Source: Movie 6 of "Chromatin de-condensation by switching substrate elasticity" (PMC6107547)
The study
The authors move human SW480 colon cancer cells back and forth between stiff glass and a soft polyelectrolyte film (about 20 kPa, called E20), and examine survival, movement and chromatin packing, with or without drugs that alter chromatin.

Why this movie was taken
It is one of the drug-treated conditions. Cells had been on E20 once without drug, were grown up on glass, then put on E20 a second time with trichostatin A (TSA, 50 nM), a histone deacetylase inhibitor used to keep chromatin open. Filming began after 24 h of culture. Left panel: phase contrast with nuclei in blue (Hoechst 33342, labelled H42). Right panel: the same field, nuclear stain only; software-tracked nuclei are coloured, one colour per cell, with lines for their paths; other nuclei are grey or white. Cells that died during filming were excluded from the tracking analysis. One image every 15 min for 20 h; the clock shows hours. Scale bar 100 µm.

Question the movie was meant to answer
How do TSA-treated cells behave on the soft film over 20 h, in shape and in movement?

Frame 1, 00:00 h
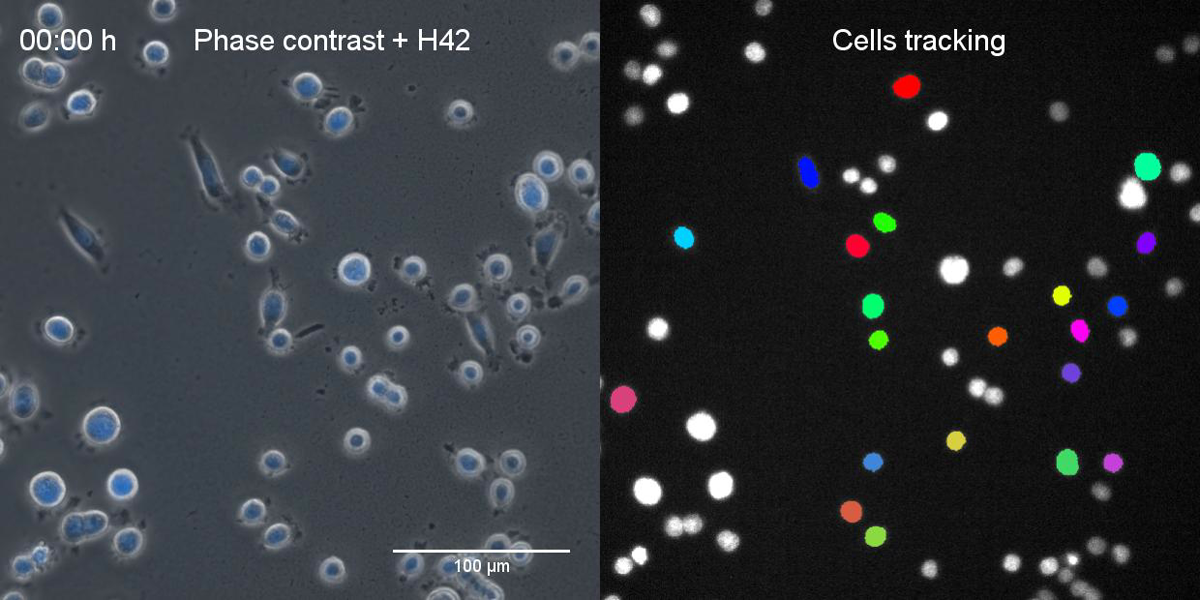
SW480 colon carcinoma cells are meeting a soft film for the second time, now with their histone deacetylases inhibited. Such a cell normally grips its substrate through integrin adhesions and pulls with actomyosin. A stiff surface resists, so adhesions mature and the cell spreads; a compliant one tends to leave the cell weakly anchored and rounded. The pull also reaches the nucleus through the cytoskeleton, so adhesion, nuclear shape and chromatin packing are linked. TSA should keep histones acetylated and chromatin open, and the movie asks what shape and motility accompany that state.

After 24 h on E20, most cells are still round, with the bright phase halo of tall, poorly spread bodies, and their Hoechst-stained nuclei are round too. A few have polarised into spindles with tapered ends, and the clearest of these holds an elongated nucleus, consistent with tension or confinement along the cell axis. So the film permits adhesion, but few cells exploit it. Cells sit singly or in pairs and small groups, not as an epithelial sheet. Nuclei vary widely in size and Hoechst intensity, probably from differing DNA content, compaction, dye uptake or focus; chromatin opening cannot be read from this. Rounding alone does not distinguish weak adhesion from mitosis or dying, and movement is still unknown.

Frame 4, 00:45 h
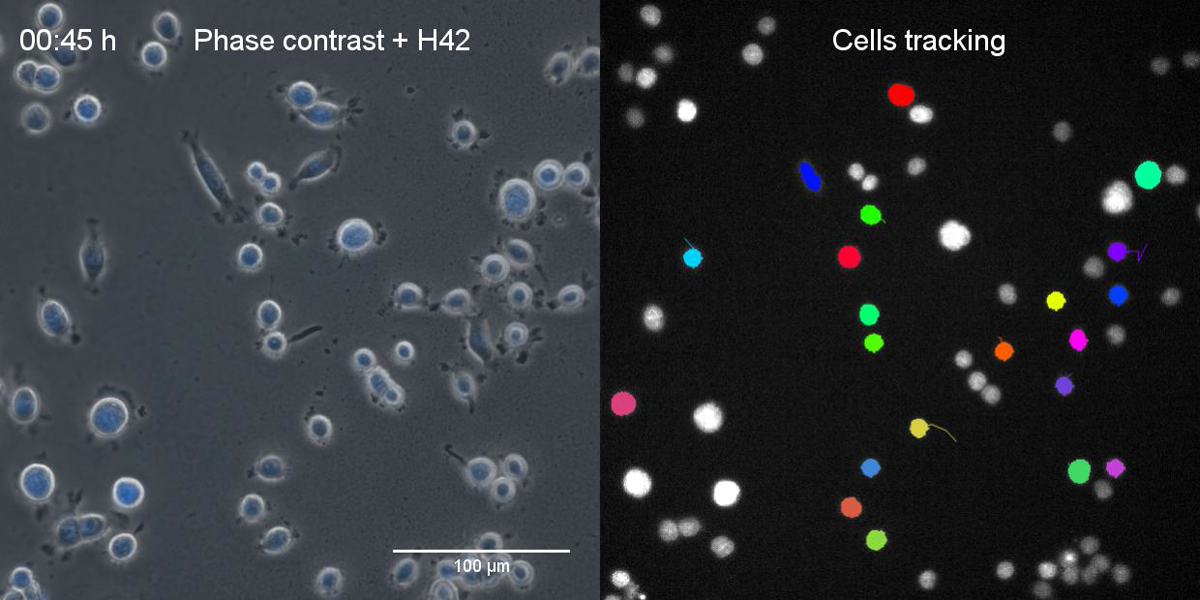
The cells are already remodelling their adhesions and shape within 45 min, so roundness here is often a passing state. A left-hand spindle drew in to a short oval by 00:15 h, then stretched out again along a different axis, its nucleus ending about 12 µm away. Elsewhere a compact cell became a tapered spindle while an elongated neighbour rounded up. Such switching suggests weak adhesions that form and release readily under actomyosin pull, though neither adhesions nor myosin are imaged.

Shape does not predict movement. The long upper spindle barely shifts, probably held at both ends, whereas one rounded cell travels roughly 20 µm (near 0.5 µm/min) and another zigzags as it rounds up. That rounded movement may be amoeboid-like; passive drift is less likely as a general cause, since neighbours go different ways. Most tracked nuclei move less than one cell diameter.

One cell at the lower-left edge is dying: its intensely Hoechst-stained nucleus breaks into several bright fragments by 00:15 h and its body blebs, which looks apoptotic although no death marker is used. Its intact neighbour shows this is not general. TSA's share cannot be judged without an untreated comparison.

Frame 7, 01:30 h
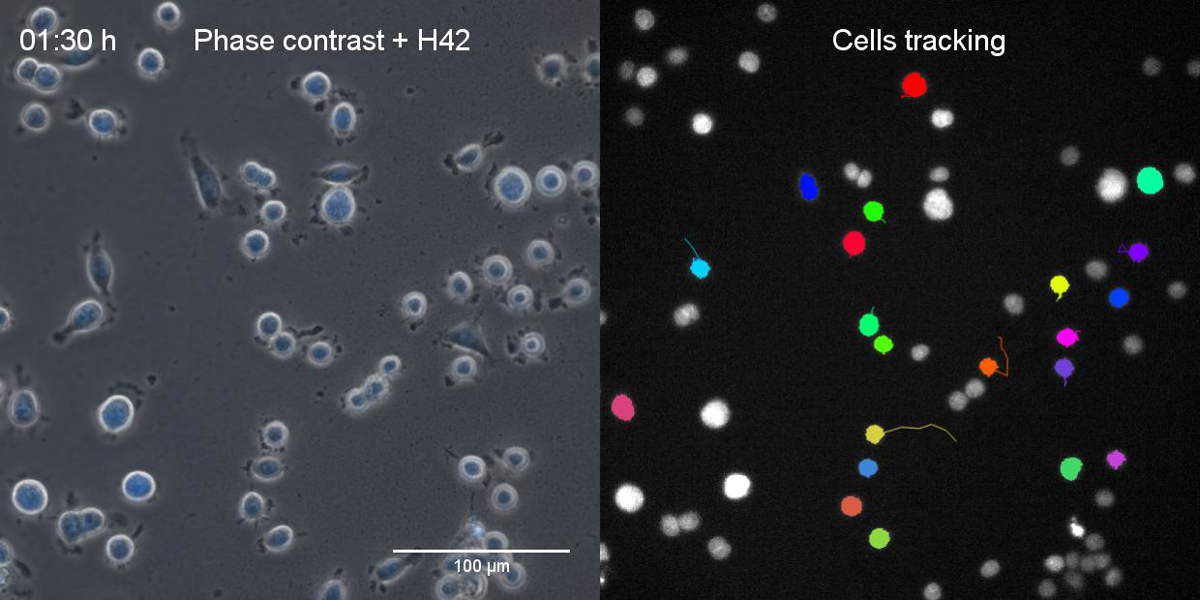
The cells are now meeting, turning and parting, so contacts on this soft film seem loose and short-lived, without a sheet forming. One cell leaves a small cluster, travelling about 25 µm, while a rounded cell turns toward the remaining pair and lines up with it; the pair meanwhile pivots roughly 90°. That pivoting fits cells holding each other more firmly than the film, though cadherins and integrins are not imaged. Elsewhere a large rounded cell and a spindle converge, and the spindle ends up lying across its neighbour, while an upper pair separates.

Motion differs in persistence as well as speed. One compact cell continues in nearly the same direction at about 0.5 µm/min, implying sustained polarity, whereas the earlier zigzagging cell doubles back about 12 µm. The long spindle stays put as its nucleus becomes less elongated, probably under reduced axial tension. One cell in the right-hand group flattens into a triangle, showing that E20 still allows spreading.

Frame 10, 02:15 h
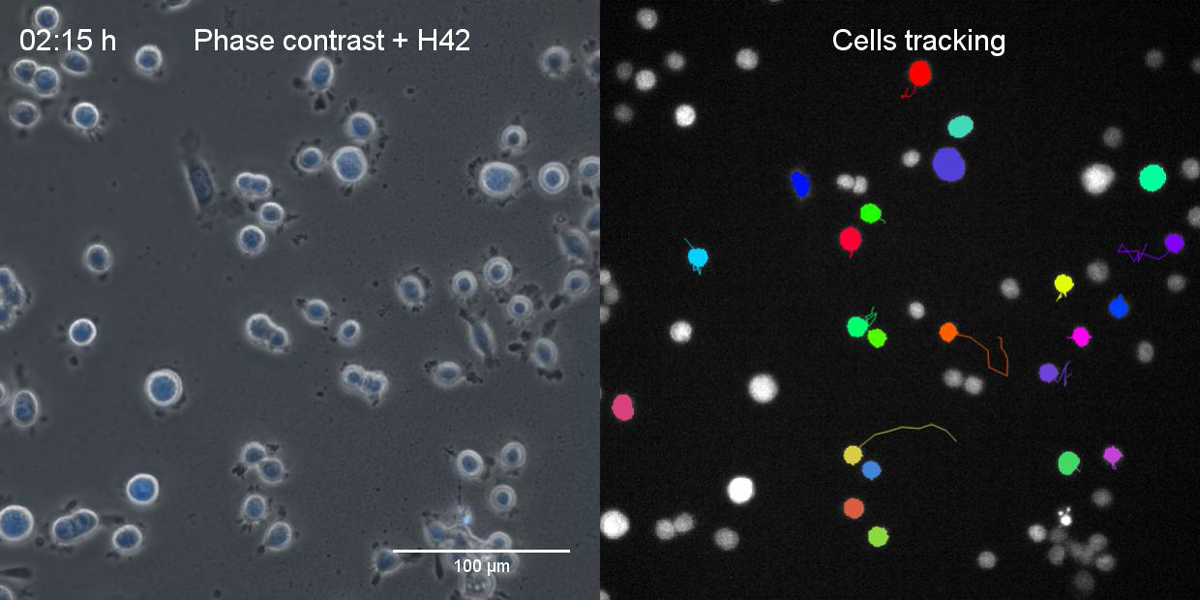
Several cells now lose their polarised form completely, so the spindle shape is as short-lived here as rounding. Both left-hand spindles become round, one by 02:00 h and its neighbour by 02:15 h, each drawing in within a single 15-min interval. That speed fits actomyosin retraction after adhesions let go. The spindle lying across the large cell also rounds up and ends beside it. The triangular cell narrows into a spindle, so its spreading did not last, whereas the long upper spindle stays flat and anchored.

Rounded cells still travel: a large left-hand one covers about 30 µm (0.7 µm/min), gaining speed. The cell that joined the pair leaves again, also covering about 30 µm, while the pair pivots further. By contrast, the persistent mover turns and slows as it reaches a neighbour, perhaps held by cell–cell adhesion.

A small, intensely Hoechst-stained body in the lower cluster, already present, now resolves into granules, possibly a fragmented dying nucleus.

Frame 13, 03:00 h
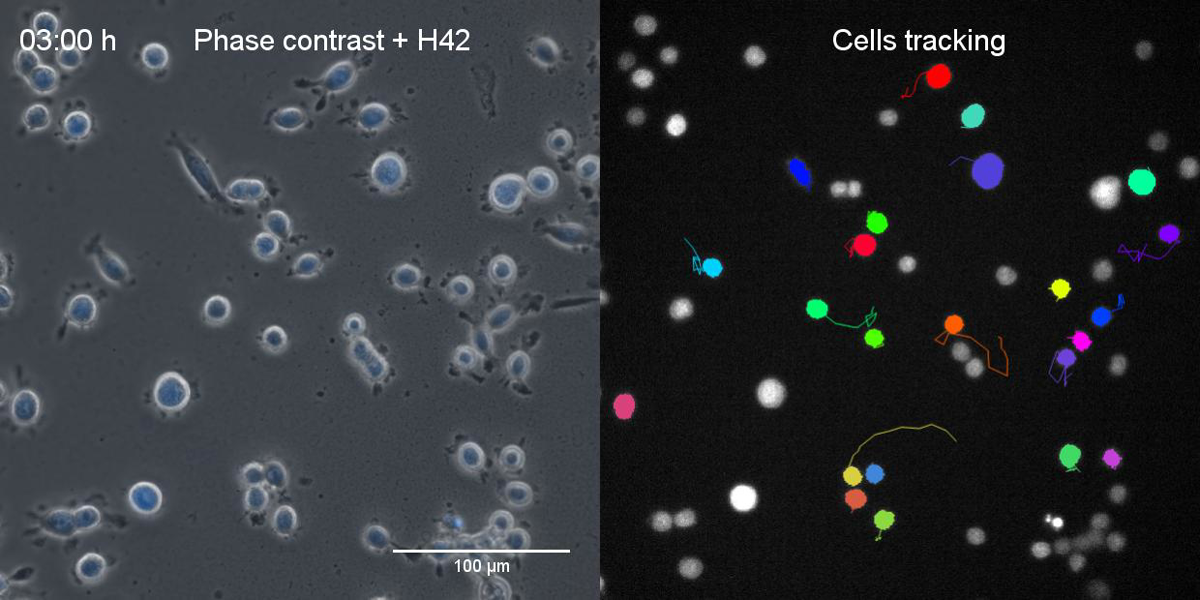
The cells are rebuilding the polarity they had just lost, so rounding here looks like a reversible release rather than failure to adhere. Both left-hand cells put out new processes; one is again a tapered spindle by 03:00 h, while its neighbour carries short protrusions and its nucleus has shifted about 13 µm. Recovery within 45 min argues against mitosis or death for these two. The anchored upper spindle narrows, reaches the doublet beside it, and its nucleus lengthens again, consistent with restored axial tension.

Contacts still turn over quickly. A touching pair stays together until 02:30 h, then one partner moves off about 20 µm in 30 min (0.7 µm/min) while the other barely moves. A large rounded cell touches its upper neighbour, then leaves. Yet the cell that had left the pair touches it again, and the formerly persistent mover settles into a compact trio. Clustering may therefore compete with escape, probably through cell–cell adhesion, which is not imaged.

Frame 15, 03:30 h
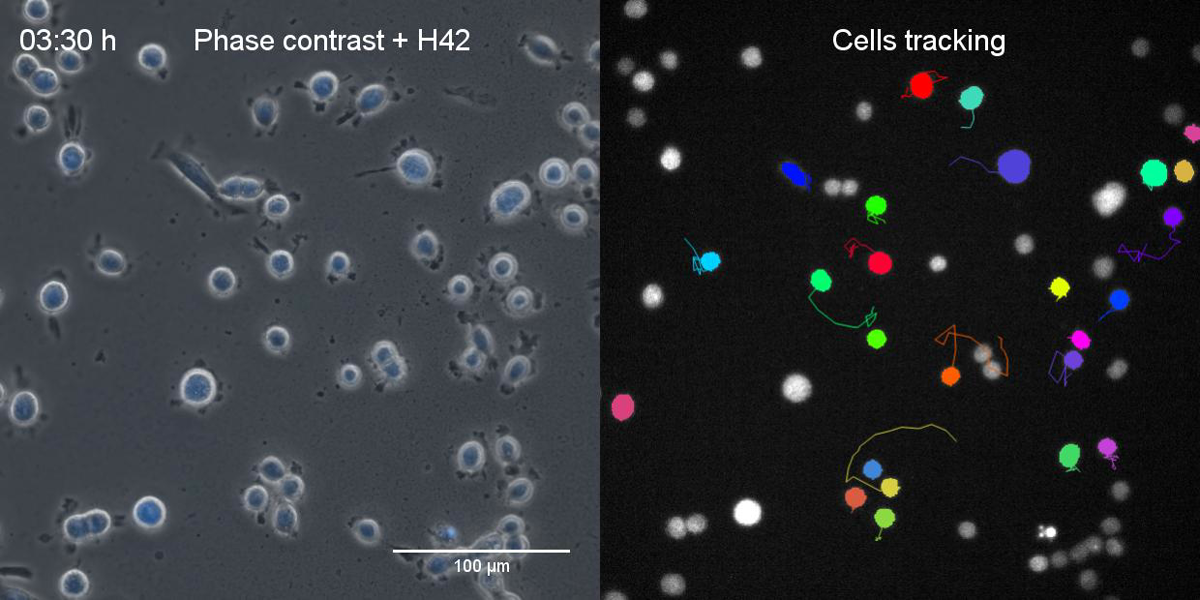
Contact on this film now acts as a brief pause, after which cells slide past one another and often swap partners. The cell that had rejoined the central pair slips along it and out the far side, covering about 30 µm (1 µm/min, the fastest run noted so far) while the pair shifts the other way. The formerly persistent mover had not settled after all: it travels about 20 µm through its cluster, mostly in the first 15 min. Another touching pair splits, and one partner moves up against the doublet beside the anchored spindle. Two upper cells touch at 03:15 h, then separate as one reverses, possibly contact repulsion.

Rounding recurs in the recently re-polarised left spindle and in two right-hand spindles, but travel continues. A large, round upper cell advances about 15 µm, leaving a thin rear process, probably a retraction fibre still stuck to the film. The anchored spindle keeps its elongated nucleus.

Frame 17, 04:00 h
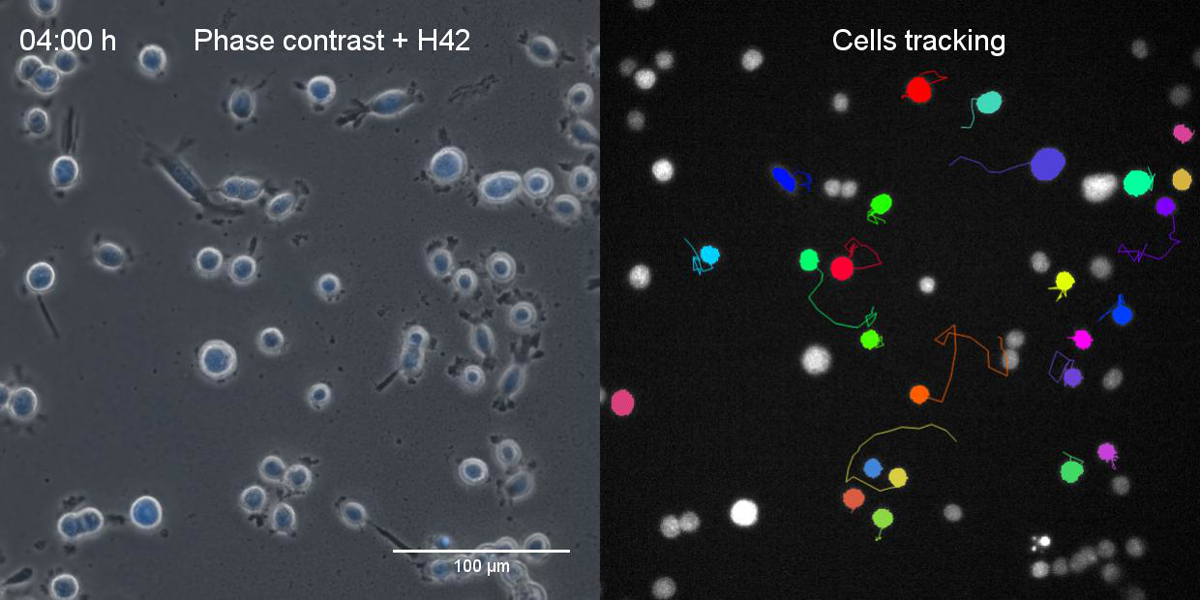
Several cells are now moving by pulling their bodies away from a rear that stays stuck, so releasing the tail, rather than gaining grip in front, may limit their travel. A rounded left-hand cell moves about 13 µm and trails a thin, straight process roughly 25 µm long. The central pair shifts about 16 µm together with a tail behind it, and a lower cell backs away from the bottom cluster on a long tether. Each process points opposite to the movement, as expected of retraction fibres; the adhesions themselves are not imaged. An upper cell stretches into a spindle with a forked rear. The large round upper cell advances another 19 µm or so, and its rear process is no longer visible, probably retracted or detached.

Direction remains unstable. The cell that slipped past the pair keeps near 1 µm/min but turns sharply, whereas another doubles back about 20 µm to meet a neighbour. One large right-hand cell elongates against its neighbour, so contacts are still being made.

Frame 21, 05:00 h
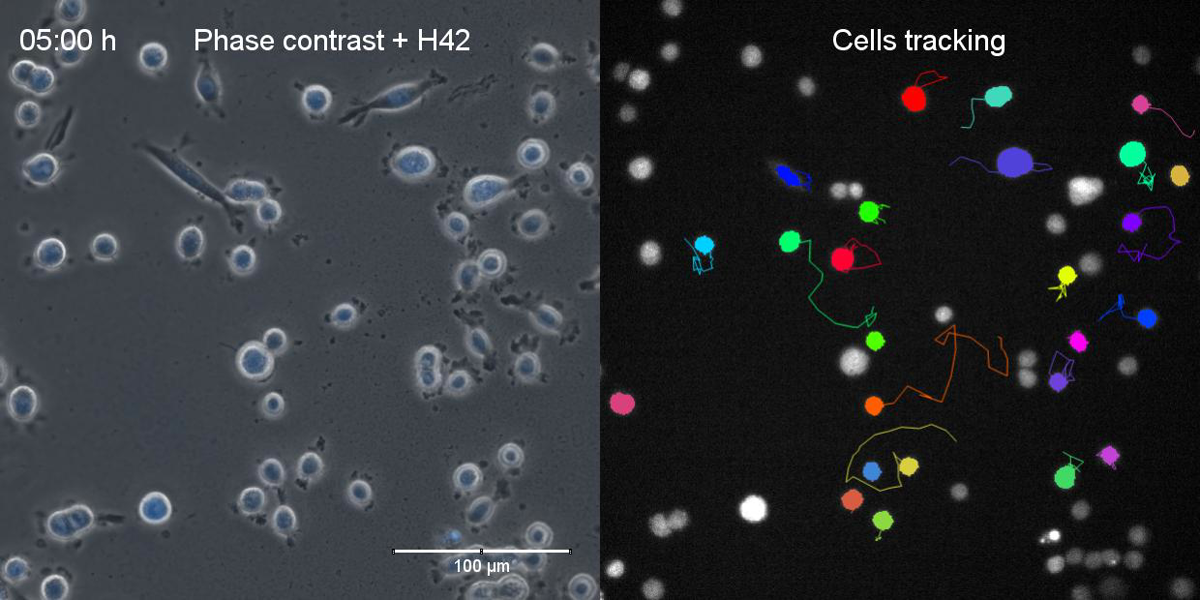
Several of the trapped rears have now let go, which supports tail release as a step in this movement without showing that it sets the pace. The left-hand cell keeps its long process until 04:30 h, then loses it within 15 min while its nucleus moves about 6 µm away from the anchor. The central pair still has a thin tail at 04:30 h; it is gone by 04:45 h as the pair shifts about 10 µm and pivots. The lower cell's tether also disappears. Adhesion failure followed by actomyosin recoil probably explains this. An upper-left cell instead leaves a dark streak behind, perhaps shed membrane or altered film.

Contact continues to redirect cells. The large upper cell meets its right-hand neighbour near 04:15 h, then retreats about 20 µm, as in contact repulsion. By contrast, a large central cell travels about 20 µm into contact with a small one, and the small fast cell below covers over 30 µm after 04:15 h.

Polarisation persists too: the forked upper cell lengthens to roughly 60 µm, and the anchored spindle stays stretched with an elongated nucleus.

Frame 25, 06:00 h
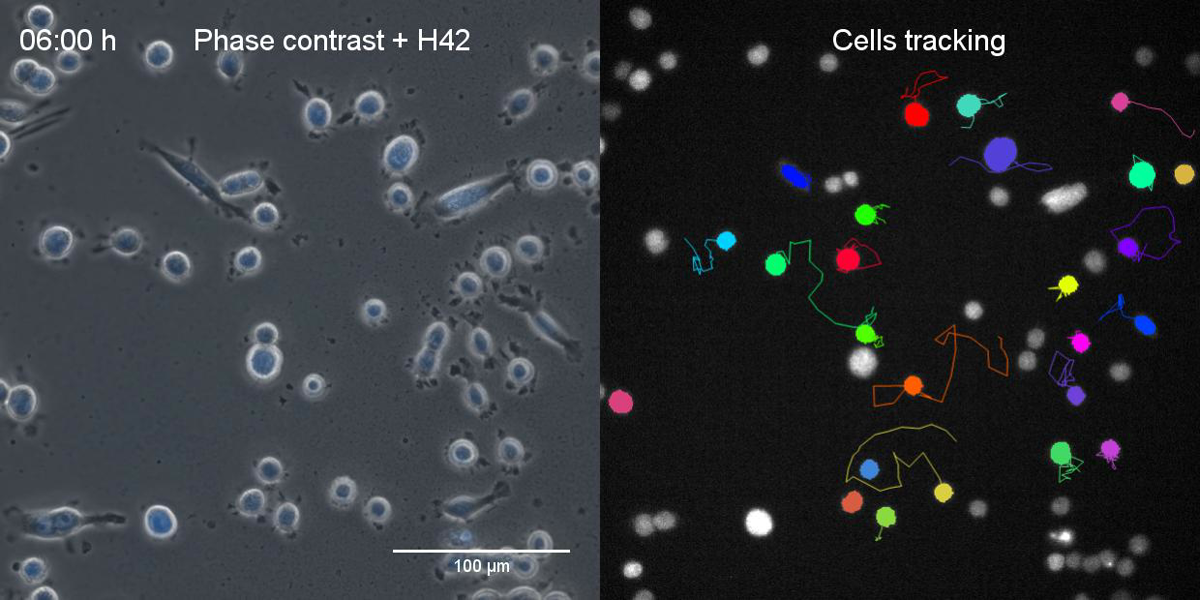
The cells trade spindle and round shapes at roughly equal pace, so polarity on this film is continually remade. The forked upper cell keeps its 60 µm length until 05:15 h, then shortens stepwise and is round by 06:00 h, its nucleus recoiling about 20 µm toward the forked rear. Here the front gave way and the old tail held, so weak grip at either end can end a run. Meanwhile the large right-hand cell stretches to about 65 µm and its compact nucleus becomes elongated along the same axis, consistent with tension or lateral squeezing. A neighbour below it slides past, covering about 36 µm while round. The lower-left doublet also stretches into a spindle, its two nuclei in line.

The small fast cell touches the large central cell near 05:15 h, then leaves at about 1.2 µm/min before stalling, again resembling contact repulsion; the large cell keeps its contact with its other small partner.

The dark upper-left streak lengthens, swings and now appears continuous with a cell at the field edge, so it was probably a cell process, not shed membrane or altered film.

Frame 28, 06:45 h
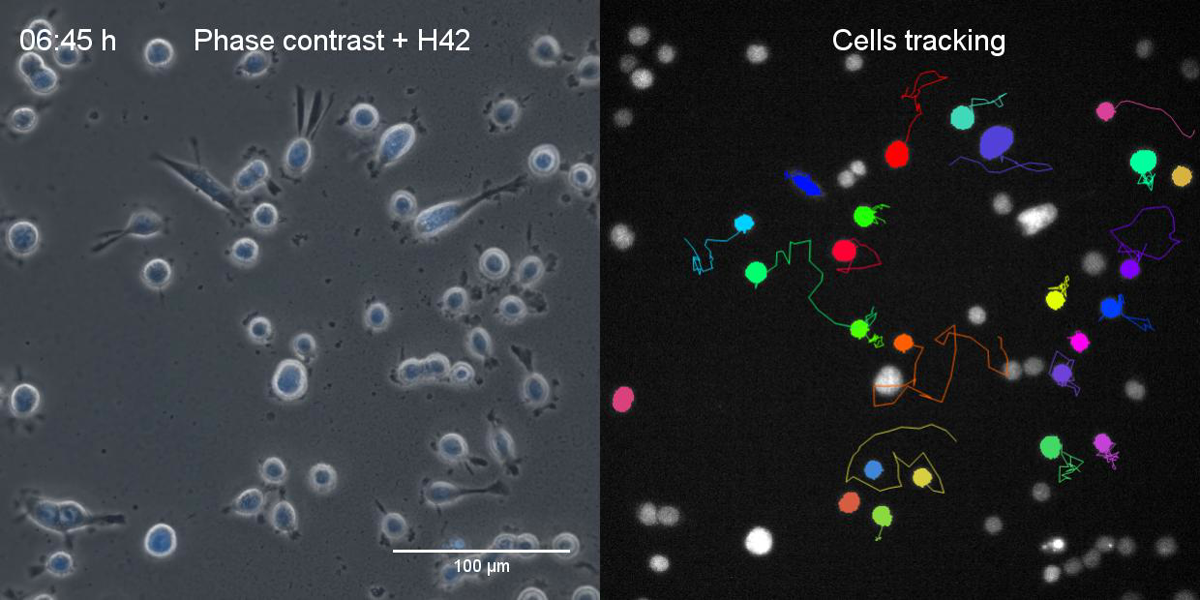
Tail-anchored movement now dominates, and some cells are held by several attachments rather than one. The compact upper cell moves about 24 µm away from a fan of separate trailing processes, probably retraction fibres still stuck to the film. A left-hand cell grows a similar tail as it advances about 14 µm. The large right-hand spindle's nucleus shifts about 19 µm away from its long rear and becomes notched at the front, showing that it deforms as the cell moves; what force indents it is not imaged.

The right-hand edge spindle instead collapses between 06:15 and 06:30 h, its nucleus jumping about 20 µm as the cell rounds, which fits adhesion failure and recoil. The upper-left streak disappears by 06:15 h and a rounded cell sits nearby, supporting its reading as a process.

The large central cell parts from the small partner it has touched since about 05:00 h and moves off toward another small cell, a contact of some 1.5 h. The doublet to its right, intact since the start, pivots about 80° and meets a third cell, so partner exchange continues around bonds that last.

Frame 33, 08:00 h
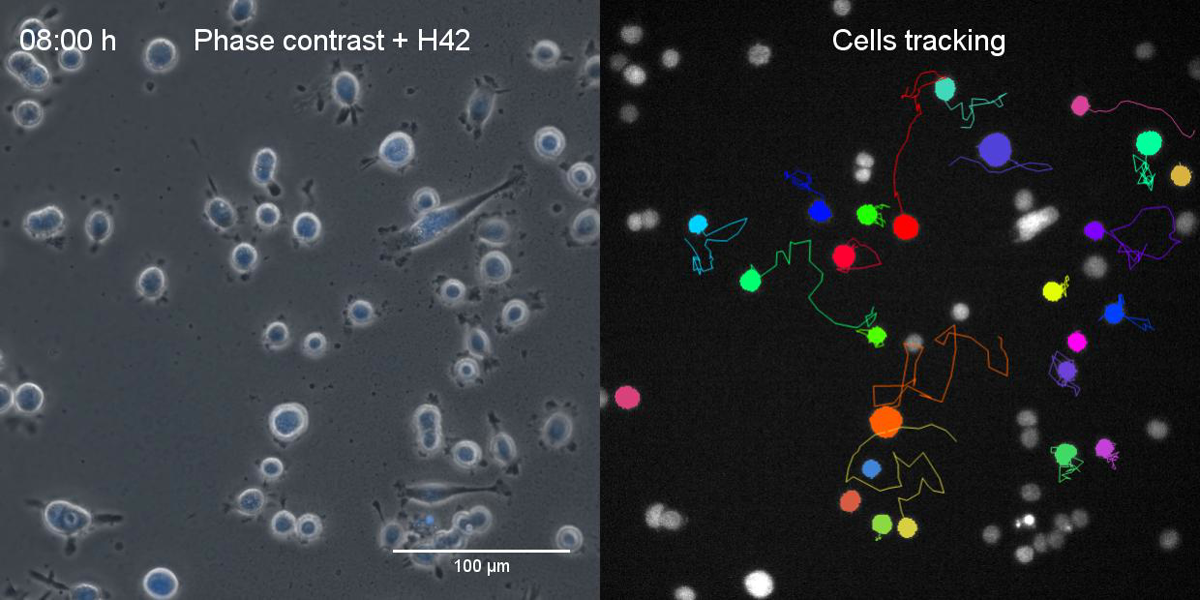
The cells are settling the tug-of-war between front and rear in opposite ways, which shows that attachment at either end can fail first. The compact upper cell's rear holds while its body advances about 40 µm, drawing its fan of processes into one strand of 50–60 µm. The strand is gone by 08:00 h, so this tether did not stop travel. The left-hand tailed cell instead reverses about 25 µm toward its tail and is round by 07:30 h, so its front probably detached. Even the long-anchored upper spindle collapses between 07:30 and 07:45 h. Its elongated nucleus jumps about 18 µm and rounds, as expected when adhesions fail and axial tension drops.

One rounded cell near the upper-left edge is entering mitosis rather than losing grip: it swells, and from 07:30 h its evenly stained nucleus breaks up into coarse Hoechst clumps, as when chromosomes condense. TSA has therefore not blocked entry into mitosis in every cell.

The right-hand spindle stays polarised, with its nucleus still elongated and notched. The right-hand doublet leaves its third cell, pivoting as it travels about 30 µm, so its internal bond outlasts the new contact. A small cell touches the large central cell, which then moves away; the software's track switches between these two, so that final step is not migration.

